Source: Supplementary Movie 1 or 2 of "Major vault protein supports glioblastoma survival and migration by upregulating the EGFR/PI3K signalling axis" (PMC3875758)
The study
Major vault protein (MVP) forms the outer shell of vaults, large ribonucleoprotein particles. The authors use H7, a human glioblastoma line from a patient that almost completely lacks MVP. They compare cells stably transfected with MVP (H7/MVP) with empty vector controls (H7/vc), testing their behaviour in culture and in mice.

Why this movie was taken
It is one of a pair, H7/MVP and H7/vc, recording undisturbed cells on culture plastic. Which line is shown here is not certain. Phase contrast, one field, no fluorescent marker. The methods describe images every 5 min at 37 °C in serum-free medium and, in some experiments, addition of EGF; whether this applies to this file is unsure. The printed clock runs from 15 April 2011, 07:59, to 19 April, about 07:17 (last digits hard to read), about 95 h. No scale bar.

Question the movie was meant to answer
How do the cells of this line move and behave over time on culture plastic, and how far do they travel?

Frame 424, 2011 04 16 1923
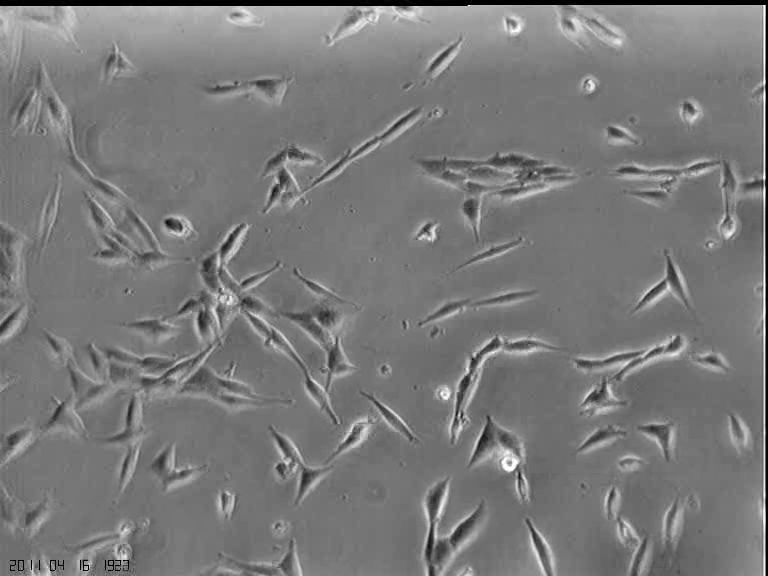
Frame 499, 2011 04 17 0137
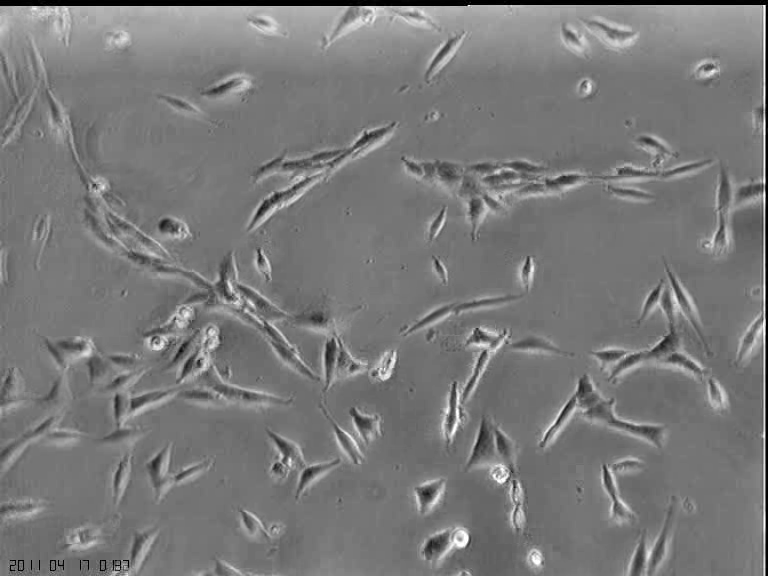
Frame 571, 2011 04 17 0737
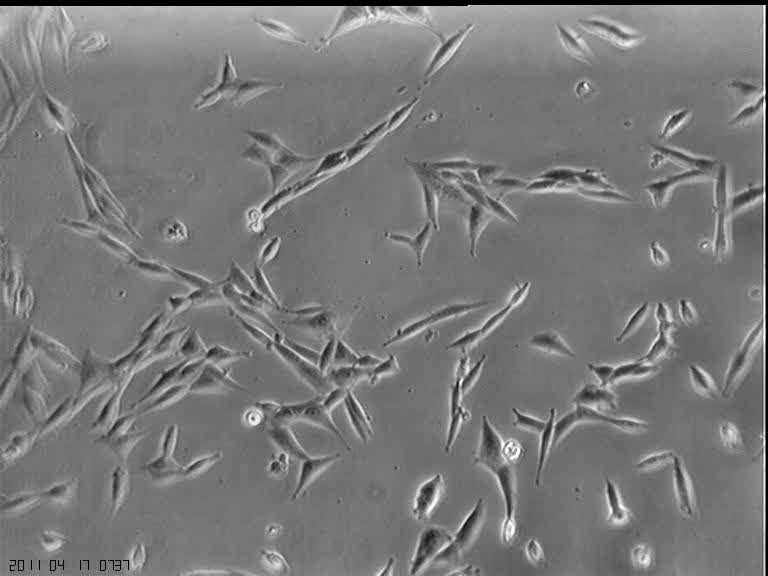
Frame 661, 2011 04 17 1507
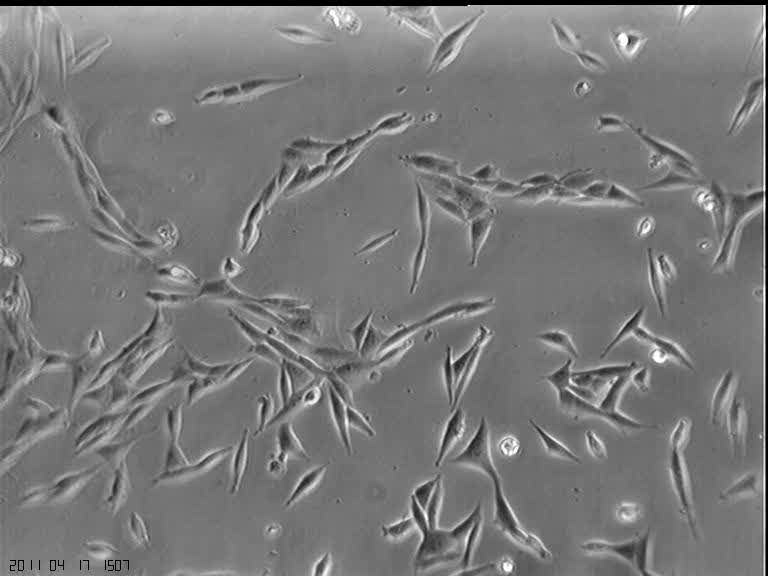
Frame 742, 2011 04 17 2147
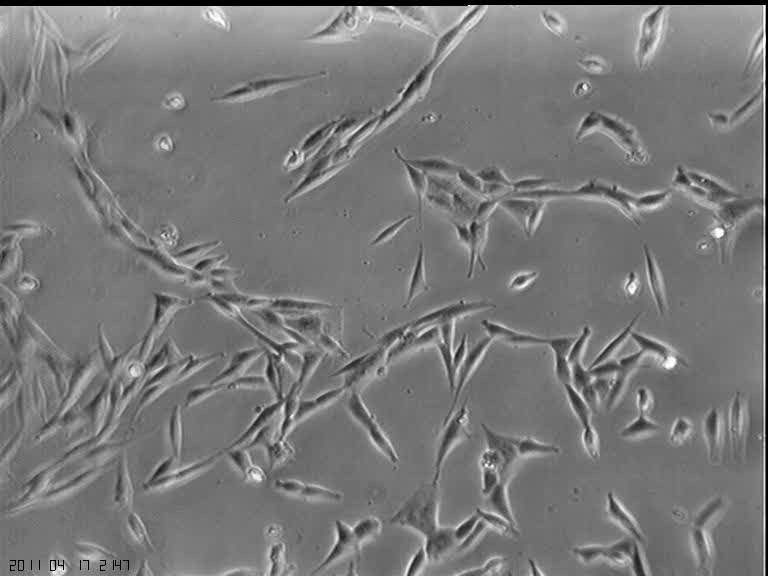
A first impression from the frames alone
Live cells keep one round, then granular, body for more than two days, through rounding of the cells that carry it. The body is smooth and refractile beside the triangular cell from about frame 424 to 661, granular by about 686 to 742, and still lies on or in the neighbouring cytoplasm at 980 to 1013. Two neighbouring cells round beside it at about frames 811 to 817 and broad cells flank it again afterwards. An unattached corpse would be expected to drift off, and many dead cells break up faster. Adhesion to a corpse, slow engulfment, or entosis (one cell living or dying inside another, known in tumours) could each hold it. Phase contrast cannot show whether it is inside a cell.

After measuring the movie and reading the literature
Tumour cells keep one dead neighbour beside them
In one traced event a brain-tumour cell rounds up and apparently dies, its remains lie loose on the dish for about eight hours, suddenly dim, and are then contacted by neighbouring cells and stay with them for more than a day while two of these neighbours divide; whether they are finally taken inside cannot be told.

What cannot be tested comes first: without a death dye, membrane marker or z-sections, death, rupture and enclosure are inferences. The history below is one event.

Cells dying in a culture without macrophages may dissolve, drift, or be held or eaten by neighbours. The first reader saw one round body kept by glioblastoma cells for over two days. The body is real and can be followed for about 50 hours, but it was not held throughout.

A live cell moves in, is round by frame 409 and smooth until 441. It then blebs for about an hour and becomes a lumpy sphere. It lies near the triangular cell, shifts across it at 545-551, and from 571 to 669 stands alone and nearly still, with a median gap of 16.5 pixels to the nearest cell.

Between frames 669 and 671 its brightness above background drops from 77 to 33, with no field-wide dimming. The gap is still 18 pixels. I infer secondary necrosis; similar steep losses of phase mass are described in PMC6994697. The gap then closes within about 40 minutes, and the body stays with cells to frame 1013, with median gaps of 1.4 to 3.2 pixels outside the rounding episode, although single frames reach 12.5.

The rounding at 811-823 is division in 2 of 2 neighbours, and the body lies beside both round cells. That makes entosis very unlikely and completed uptake before then unlikely. Uptake afterwards remains open. A second cell breaks up there by 1069, so identity is lost after about 1060.

My tempting reading, that the corpse became sticky only once it had ruptured, does not hold. Another body stays on a cell while still bright for about 14 hours. A search for similar dimming steps, which recovered the known case, showed no second intact dimmed body among 26 flagged tracks viewed from both phase-contrast movies; one further flagged track was not viewed on that sheet. An earlier search failed its own control and is discarded. The two fluorescence movies are too short.

The paper uses these movies for migration and reports death only at endpoints. The nearest result is in cultured astrocytes, which gather, attach and store corpses for days (PMC3312890); normal cells also engulf necrotic kin, even in mitosis (PMC7864402). What is left as new is one well-traced example in a glioblastoma line. It is ordinary corpse retention, of modest interest. Propidium iodide plus a membrane marker, over many corpses, would settle rupture and enclosure.

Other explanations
(1) Entosis (live invasion): about 2%. Against: the body stands free for 8 h and dims while free.
(2) Slow phagocytosis complete before 811: about 10%. For: overlap with the cell from 679. Against: a separate sphere beside both round cells.
(3) Engulfment after division (831-1013): about 35%. For: it sits within the outline of a broad sheet. Against: it could equally lie between daughters or on top. Undecided.
(4) Several bodies swapped at the site: about 5% for 461-1013; identity is certainly lost after about 1060.
(5) Dimming is focus or encoding artefact: about 3%. Against: no field-wide dimming, and the state persists.
(6) A cell spread over a stuck corpse by chance: about 40% for the moment of contact.

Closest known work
PMC3312890 (opened), the nearest: cultured astrocytes adhere to and gather corpses, many only attached at day 1, and do not degrade them for days. Same: corpse collection and long storage by glial-type cells. Differs: normal astrocytes, enclosure proved by TEM/confocal. Left as new: only that one such event is seen in a glioblastoma line, with neighbours dividing beside the corpse.
PMC6994697 (opened): blebbing then rupture as secondary necrosis; same death course.
PMC7864402 (opened): normal cell lines attach to and engulf homotypic necrotic cells, even in mitosis; here the body is beside the mitotic cells.
PMC5505699 (opened): mitotic entosis; not what is seen.
PMC6695441, PMC4609350 (listing only): non-professional phagocytosis.

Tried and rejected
"Corpses become sticky only after rupture": rejected as a general claim; 1 event for, 1 clear counterexample (bright body on a cell, about 633-805), and no second dimming-then-pick-up event among the 26 flagged tracks shown. Automated corpse lifetimes: the list includes thin live cells and a field shift at 341-343, so no population or line comparison is given; the 41-h track in s004 is not claimed as one corpse. Step search in a check failed its positive control and was discarded. Which cell line is shown was not established.

